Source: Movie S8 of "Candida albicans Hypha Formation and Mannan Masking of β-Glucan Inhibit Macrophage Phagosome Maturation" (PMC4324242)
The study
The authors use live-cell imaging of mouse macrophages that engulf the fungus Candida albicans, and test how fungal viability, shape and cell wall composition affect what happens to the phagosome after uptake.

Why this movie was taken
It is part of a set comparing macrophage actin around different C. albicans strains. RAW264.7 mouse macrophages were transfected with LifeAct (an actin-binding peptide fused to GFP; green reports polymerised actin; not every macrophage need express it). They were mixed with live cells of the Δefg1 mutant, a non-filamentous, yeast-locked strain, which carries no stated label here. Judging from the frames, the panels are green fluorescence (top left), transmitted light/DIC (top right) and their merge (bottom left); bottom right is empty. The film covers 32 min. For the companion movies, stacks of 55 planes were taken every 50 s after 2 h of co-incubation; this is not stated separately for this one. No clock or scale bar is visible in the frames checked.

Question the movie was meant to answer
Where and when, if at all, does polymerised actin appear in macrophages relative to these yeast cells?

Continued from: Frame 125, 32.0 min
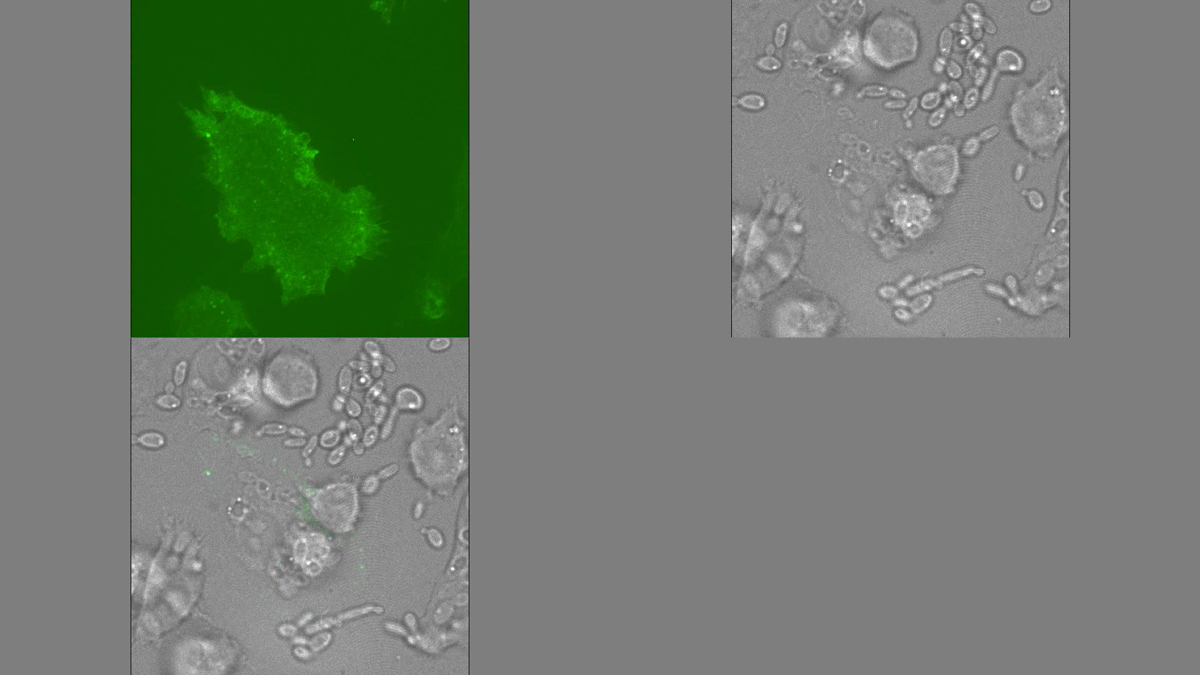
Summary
Macrophages use branched-actin assembly, probably Rac- and Arp2/3-driven, both to ruffle and to build phagocytic cups, and this film shows both. A dimly labelled macrophage covers the mother cell of a budding yeast by 13.7 min, then holds an actin collar at or near the mother-bud neck from 15.2 to 23.0 min. The collar vanishes by 23.5 min as the cell spreads and the bud no longer projects. From 24.8 min the same macrophage engulfs a second budding yeast: its collar passes from bud to neck to mother and is gone by 27.9 min, and the pair is drawn inward uncoated. A third structure forms on a fungal chain by 32.0 min. The strongly labelled area, one or two cells, covers an ovoid yeast with its neighbour at 3.6-4.6 min and probably engulfs them, then ruffles along its flank for the rest of the film, mostly without a yeast, including a hollow shell at 14.5 min.

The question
Largely answered. Polymerised actin appears at the cup, travels with its rim and leaves within about half a minute of reaching the far end of the prey (24.8-27.9 min). It lasts far longer, about 8 min, where a cup stalls at a neck. Yeast already inside show no lasting coat: the second pair stays uncoated for about 4 min, apart from brief local foci at 28.9-30.7 min, and the older oval outline stays uncoated from 6.2 min to the end. Membrane sealing is not resolved, completion of the first stalled uptake is inferred from the bud's disappearance, and the 3.6-4.6 min uptake is probable only. LifeAct stays sharp over a bud that transmitted light shows out of focus, as a projected stack would, so a coat missed through focus is unlikely.

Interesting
1. Two cups of one macrophage treat the mother-bud neck differently: one stalls for about 8 min, the other passes in about a minute. The first started from the mother and the second from the bud, so geometry may decide, as curvature does in Dictyostelium (PMC3022777). The difference is clear, but there is one example of each. Many budded yeast scored by the end first touched, with an outside-only stain, would test it.

2. Actin assembly keeps returning to the flank facing the rounded, unlabelled macrophage (from 9.8 min, including 16.5 and 32.0 min). Contact may bias Rac activity or macropinocytosis. The recurrence is clear, but the cause is uncertain with one example. A Rac biosensor, fluid-phase dextran uptake and comparison with isolated macrophages would test it.

3. Elongated fungal bodies lie with budding yeast at 24.8 and 32.0 min, although the strain is described as yeast-locked. They may be residual elongated growth, chains seen side-on, or opaque-like cells: losing EFG1 favours opaque switching (PMC6470211), and opaque cells lacking both EFG1 and WOR1 are elongate (PMC7568642). Their shape is clear, their origin is not. Septum staining, longer tracking and an opaque-phase reporter would tell.

